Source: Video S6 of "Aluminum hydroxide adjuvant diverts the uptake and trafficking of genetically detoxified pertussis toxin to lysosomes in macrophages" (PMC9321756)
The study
The authors use cultured macrophage-like cells (mouse RAW 264.7 and human U-937) to examine how aluminum hydroxide particles are handled by cells, and how a vaccine antigen is handled when free or adsorbed to those particles. The antigen is gdPT, a pertussis toxin made non-toxic by two point mutations in its enzymatic subunit.

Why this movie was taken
It is part of the basic description of free gdPT, without adjuvant. Live U-937 cells were incubated for 30 min at 4 °C, a temperature that prevents internalization, with gdPT coupled to Alexa Fluor 488 (green). Imaging began immediately afterwards under tissue culture conditions, which permit endocytosis. Green is the only channel and reports the labelled gdPT; no membrane, nucleus or organelle is separately marked. Single panel; each image is a single confocal plane, taken every 1 min and shown at 5 frames per second. The printed clock runs from 00:00 to 00:14 min (read as hours:minutes, given the 1 min interval). Scale bar 5 µm.

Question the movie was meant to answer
Where is the labelled gdPT in relation to the cell, and does its distribution change over time, and if so how?

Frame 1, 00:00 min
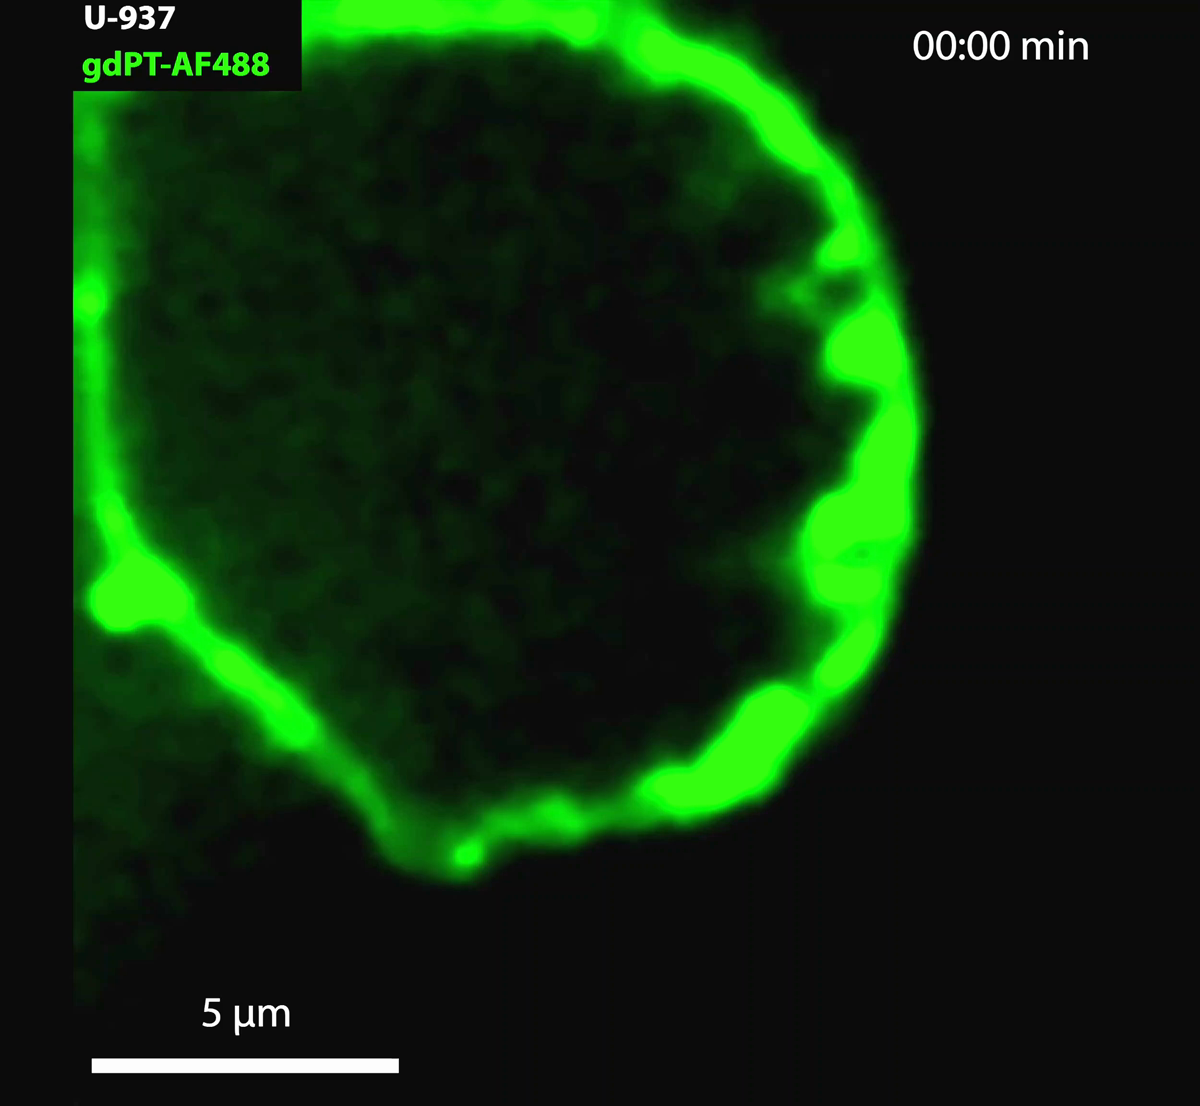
U-937 cells are human monocyte-like cells that constantly take up pieces of their plasma membrane and whatever is bound to it. Pertussis toxin is known from other work to attach through its B subunits to sialylated glycoproteins and glycolipids (PMC6723225). The two mutations in gdPT lie in the enzymatic subunit and leave the overall fold nearly identical (PMC7406505), so binding and entry should be largely preserved. In other cells most endocytosed native toxin is sent to lysosomes, and only a minor pool travels back through the Golgi to the ER (PMC6723225). Cold loading lets gdPT bind while endocytosis is halted, and warming releases that block, so the movie asks whether surface-bound antigen moves inward.

At the start, gdPT decorates the cell's periphery almost continuously while the interior is nearly empty, as expected for antigen held at the plasma membrane. The coat is uneven: thick patches bulge toward the cytoplasm along the free side, whereas the flatter side, probably pressed against a neighbour, carries a thinner line with one large knot. The patches may be receptors clustered by multivalent gdPT, folded membrane, or endocytic pits already forming as the cell warms; saturated signal and a single plane cannot separate these. Faint wisps reach inward from some patches, but no clearly detached vesicle is visible, so internalization has at most just begun.

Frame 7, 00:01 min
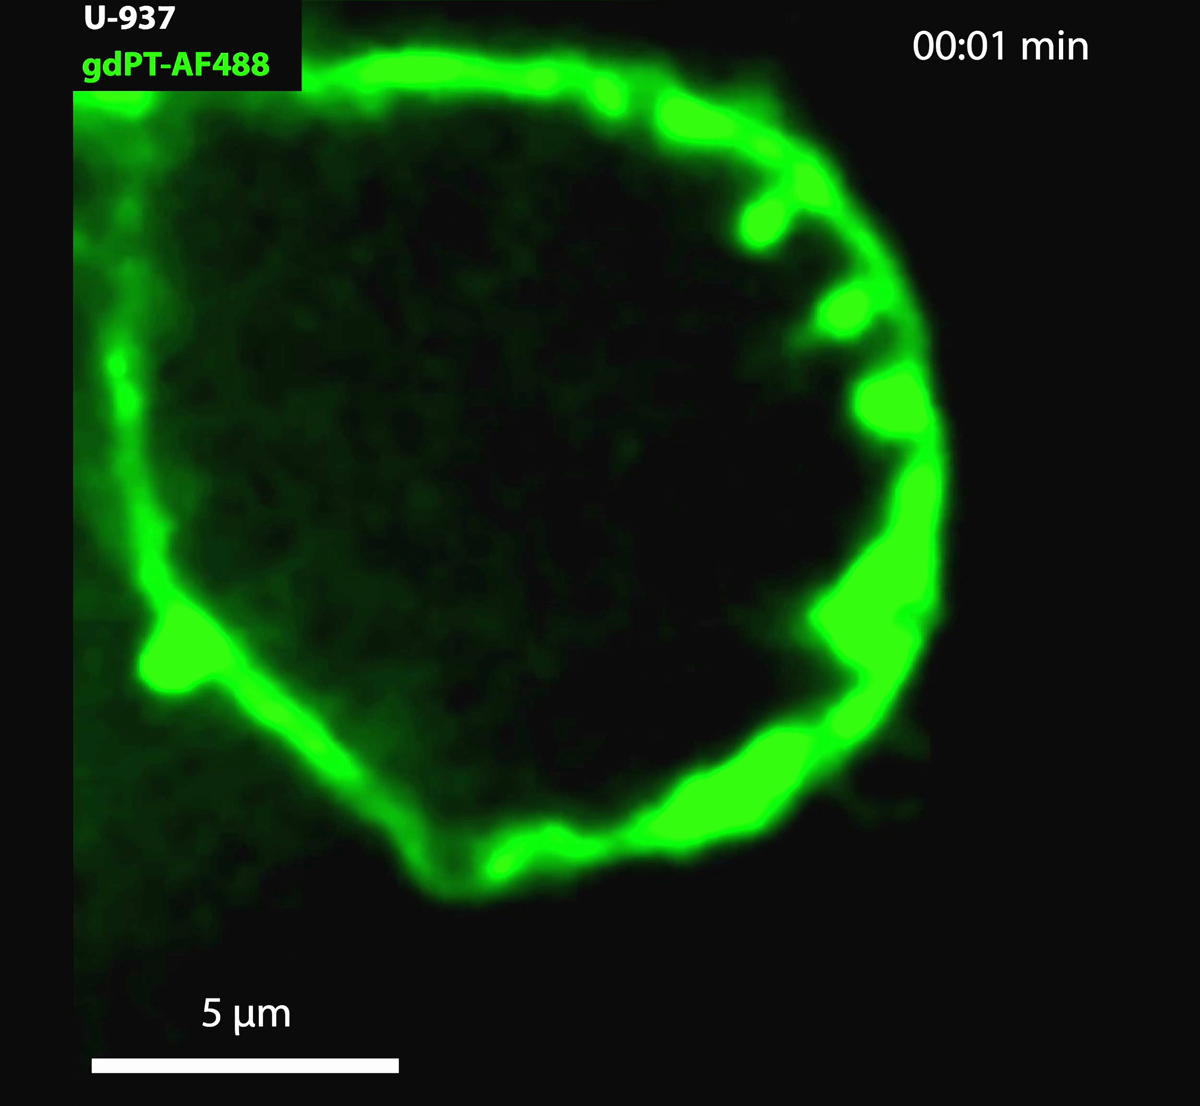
The cell seems to be gathering gdPT into discrete inward buds, which fits endocytosis resuming as it warms. Along the free side, two rounded, gdPT-rich bodies now project into the cytoplasm on short connections to the surface, roughly where only a faint blur and a wisp lay a minute ago; a third, broader bud sits beside them. At nearly 1 µm each, they are far larger than single clathrin-coated pits (about 0.1 µm in other cells), so they are probably clusters of pits or vesicles, or deeper membrane folds, with blur and saturation enlarging them.

The large patch farther along has reshaped into an inward-pointing wedge, and faint threads outside the cell suggest thin surface protrusions carrying gdPT. The whole cell also shifted by less than 1 µm, so a change of optical plane could have revealed some buds that already existed. The deep cytoplasm remains nearly empty, so most antigen is still at or just beneath the membrane.

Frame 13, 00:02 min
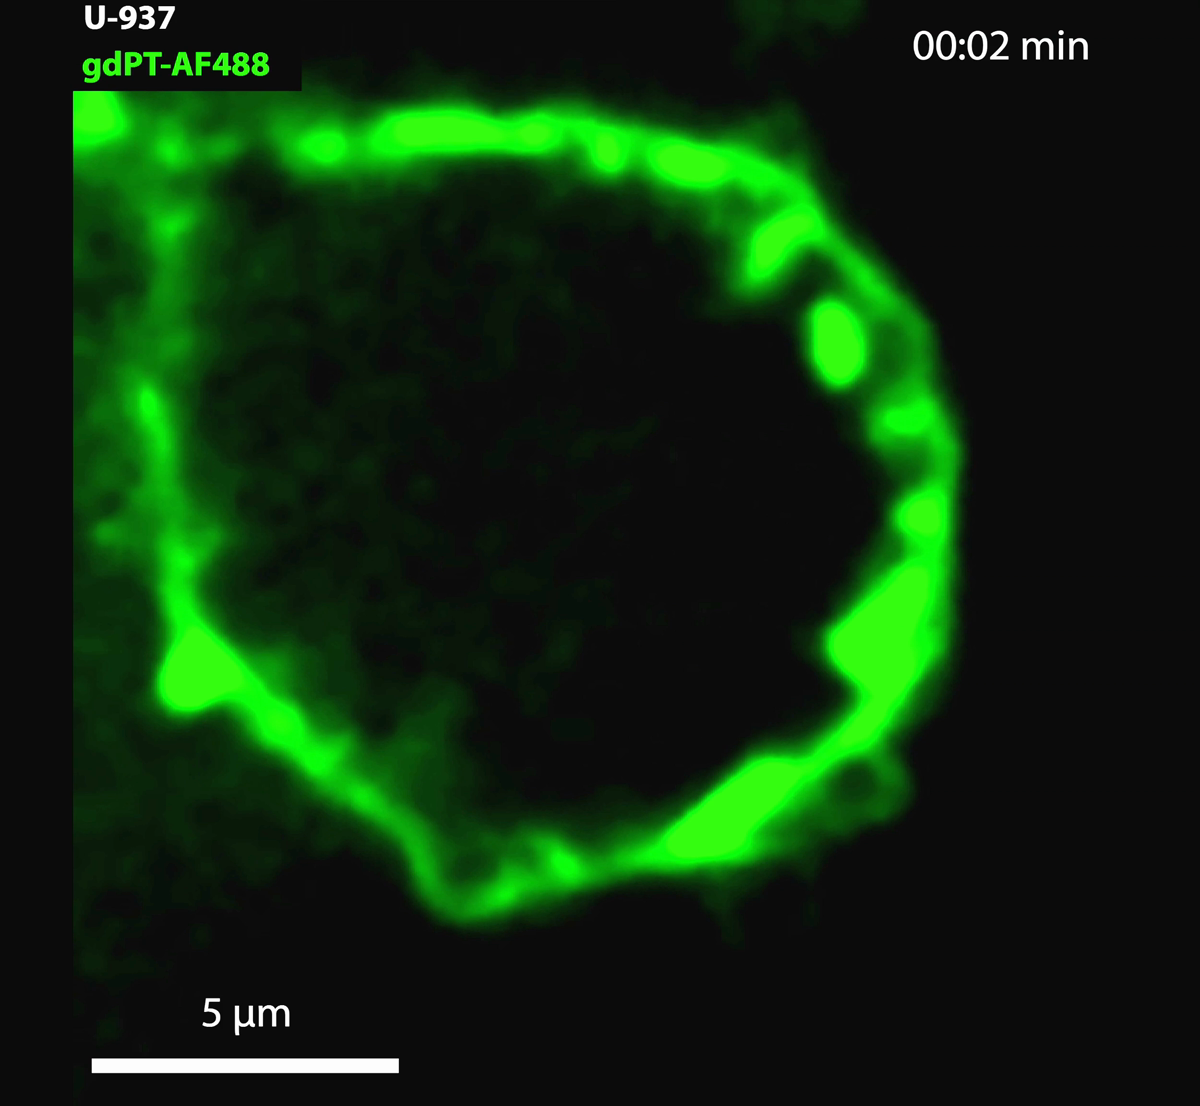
The cell now appears to hold a gdPT-rich body largely separate from the surface, the best hint of uptake so far. The middle bud, joined to the rim a minute ago, has probably become the oval about 1 by 1.5 µm just beneath the membrane. The gap between them is dimmer, not empty: signal there is still about two thirds of that in the adjoining membrane, whereas the deep cytoplasm shows none. Blur between two bright structures could fill the gap, but so could a remaining neck, in or just outside this plane, so detachment is likely rather than proven. The neighbour toward the upper rim is still attached, while the broader bud on the other side has shrunk and dimmed. If detached, the oval could be a cluster of endosomes or a large vesicle.

The surface is also restless: near the large patches, gdPT outlines a small loop outside the cell where faint threads lay before, probably a ruffle or small bleb. Ruffles could feed large macropinocytic vesicles, though no loop is seen closing inward. The upper edge has moved inward by nearly 1 µm, so cell movement or a different plane may explain some changes. The deep cytoplasm remains almost free of antigen.

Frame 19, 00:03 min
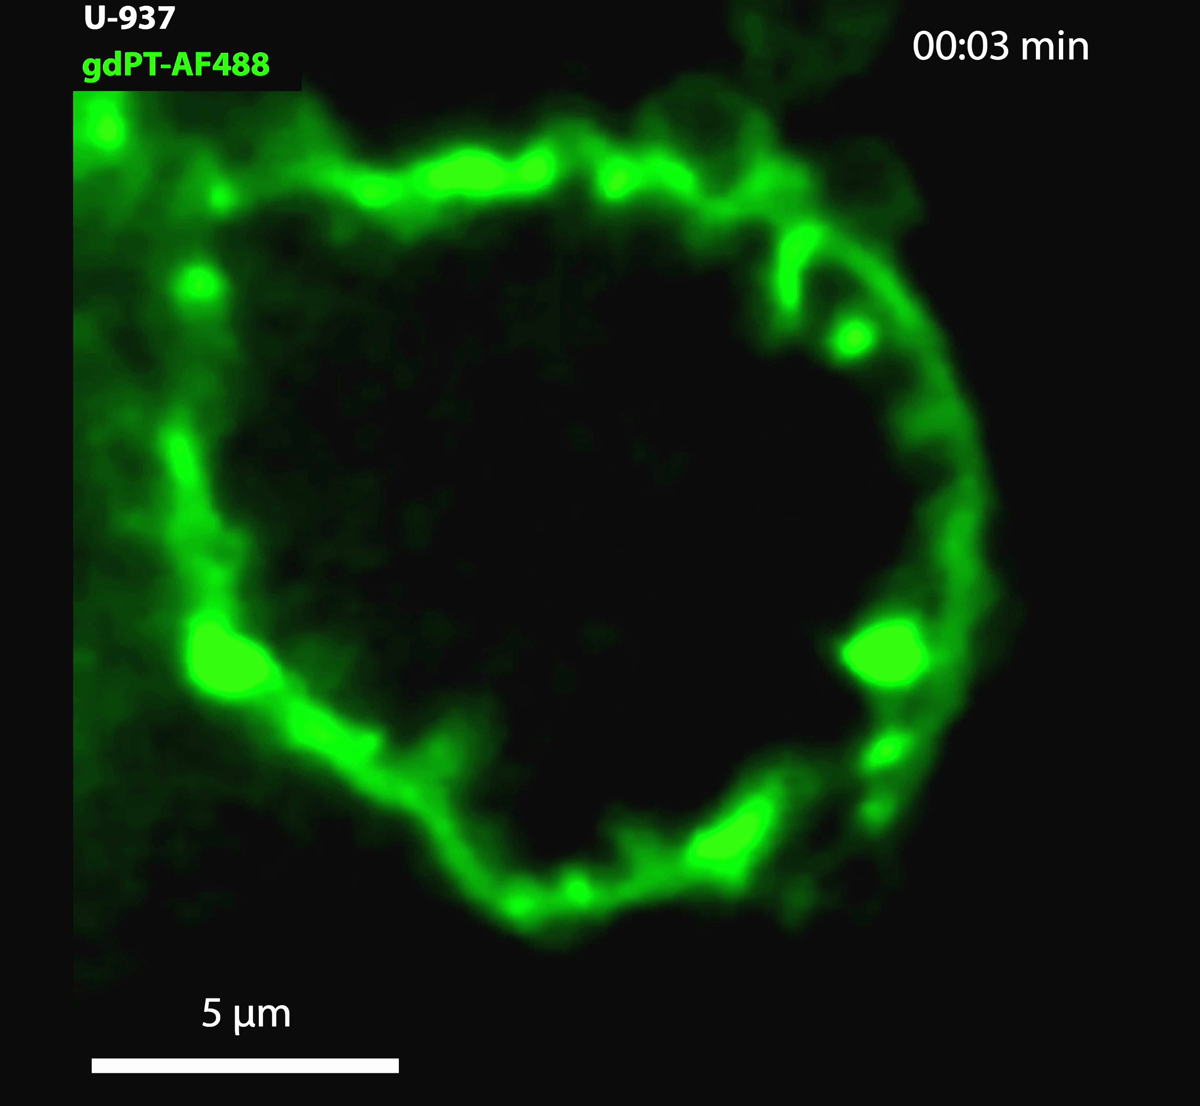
The cell seems to be concentrating gdPT into compact bodies beneath the surface while the free-side membrane between them loses signal, as expected if clustered antigen is being drawn into endocytic compartments. The free-side coat, saturated a minute ago, has typically fallen by about 40% or more. The large wedge has rounded into a body about 1.3 µm across, bulging inward from a now dimmer rim that it still touches. The oval has shrunk to a spot of about 0.8 µm, still set off from the rim by a dimmer but not empty gap; it may have divided, compacted or partly left this plane. Its hooked neighbour is still attached. The dimming also affects other patches, so a change of plane, and perhaps some bleaching, may contribute.

Two faint, rounded outlines up to about 2 µm wide have appeared outside the upper rim, probably blebs or ruffles with little bound gdPT. One lies against a hazy patch farther out, probably part of a bleb or cell fragment grazed by this plane. The upper edge has moved inward again while the free side moved outward, so the cell is shifting or changing shape. The interior remains nearly empty, perhaps partly because a large unlabelled nucleus fills it.

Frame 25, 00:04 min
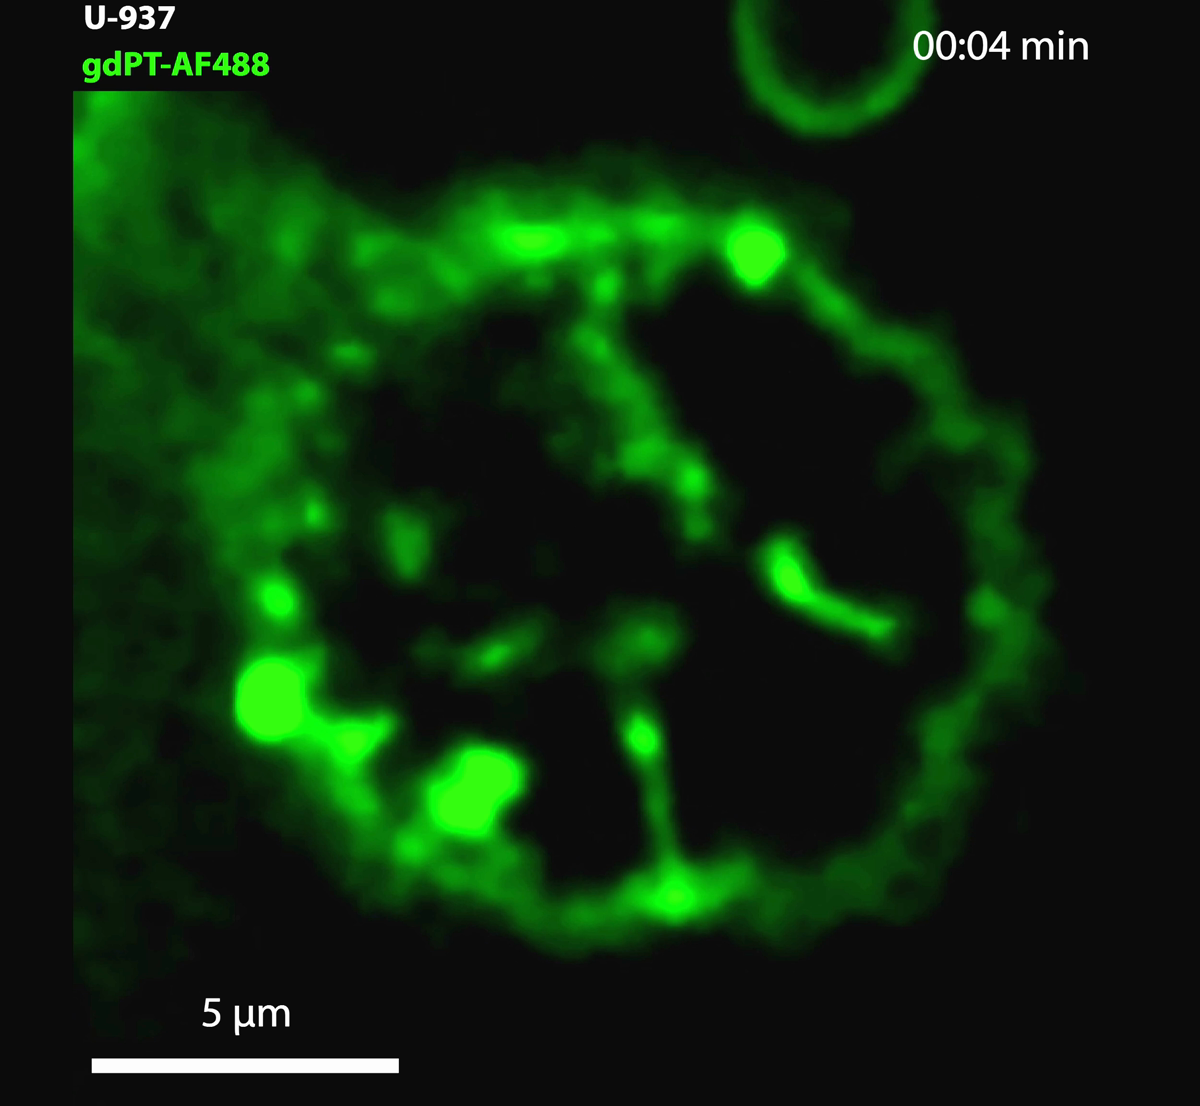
The cell now shows gdPT deep in its interior. A beaded strand about 4 µm long runs inward from the upper rim, a thin strand of about 3 µm rises from the opposite rim, and a curved rod of about 2.5 µm and several spots appear unattached in this plane. These could be tubular endosomes or deep membrane infoldings still open to the outside, perhaps threading around an unlabelled nucleus. The two strands are joined to the rim, which fits infoldings as well as tubules; the curved rod has no visible link to it, which favours an endosome.

However, the whole scene changed within one minute: the free-side rim has lost about half its remaining signal and become ruffled, and the upper and neighbour-facing surfaces look hazy. Outside the cell, the hazy patch of the last two minutes has given way to a sharp ring-like outline about 3 µm wide, probably a large bleb or cell fragment cut by this plane instead of grazed. This suggests that the cell rolled or the focal plane moved, so much of this antigen may already have been inside. The earlier near-empty interior therefore described only that plane, and individual buds cannot be followed across this jump. Antigen still lines the surface, so any uptake is partial.

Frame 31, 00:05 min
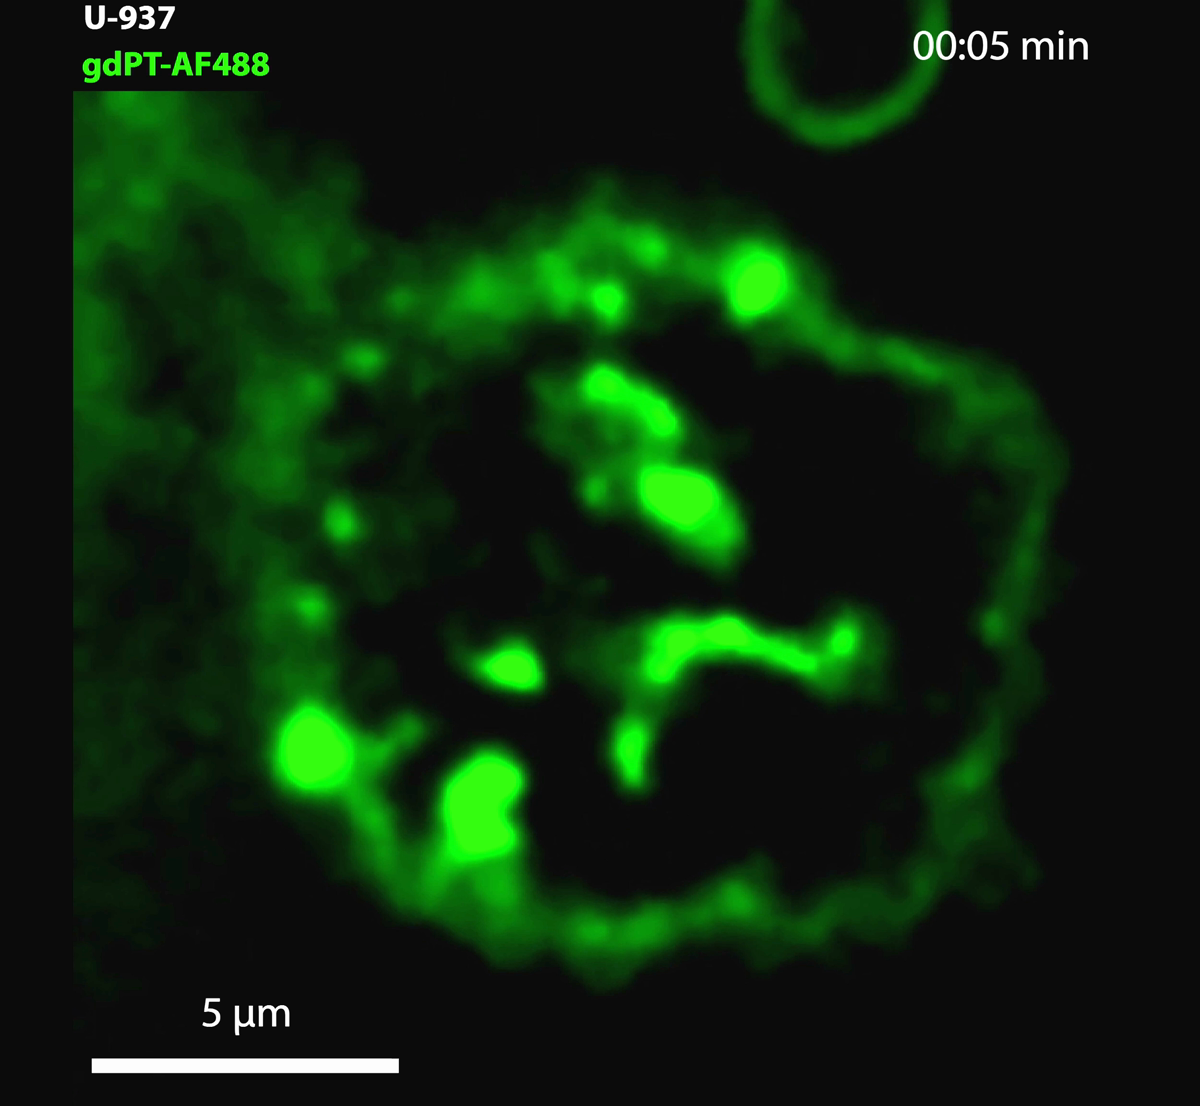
The cell now holds much of its deep gdPT in large, bright compartments, at least one with no visible link to the surface, which favors endosomes over open membrane infoldings. The strand from the upper rim has given way to an equally long but brighter body of about 4 µm, a rod joined by a neck to a thicker inner end. It has drawn away from the rim, but only a dim gap of 0.5 to 0.9 µm separates them, so its detachment is less secure. The strand from the opposite rim has lost its base. Its upper end remains as a stub of about 1 µm, joined by a dimmer neck to a bent tubule of about 4 µm where the separate rod and blurred spot lay; the dark space between this branched tubule and the rim is complete in this plane. Endosomes may be fusing or gathering here, probably around an unlabelled nucleus.

The large peripheral knots remain recognizable and have shifted by about 0.5 µm, much as the whole cell did, though the rim has changed shape. A small tilt or focus change could still hide necks and brighten structures already present. The upper rim has dimmed, consistent with inward transfer, but gdPT still outlines the whole cell.

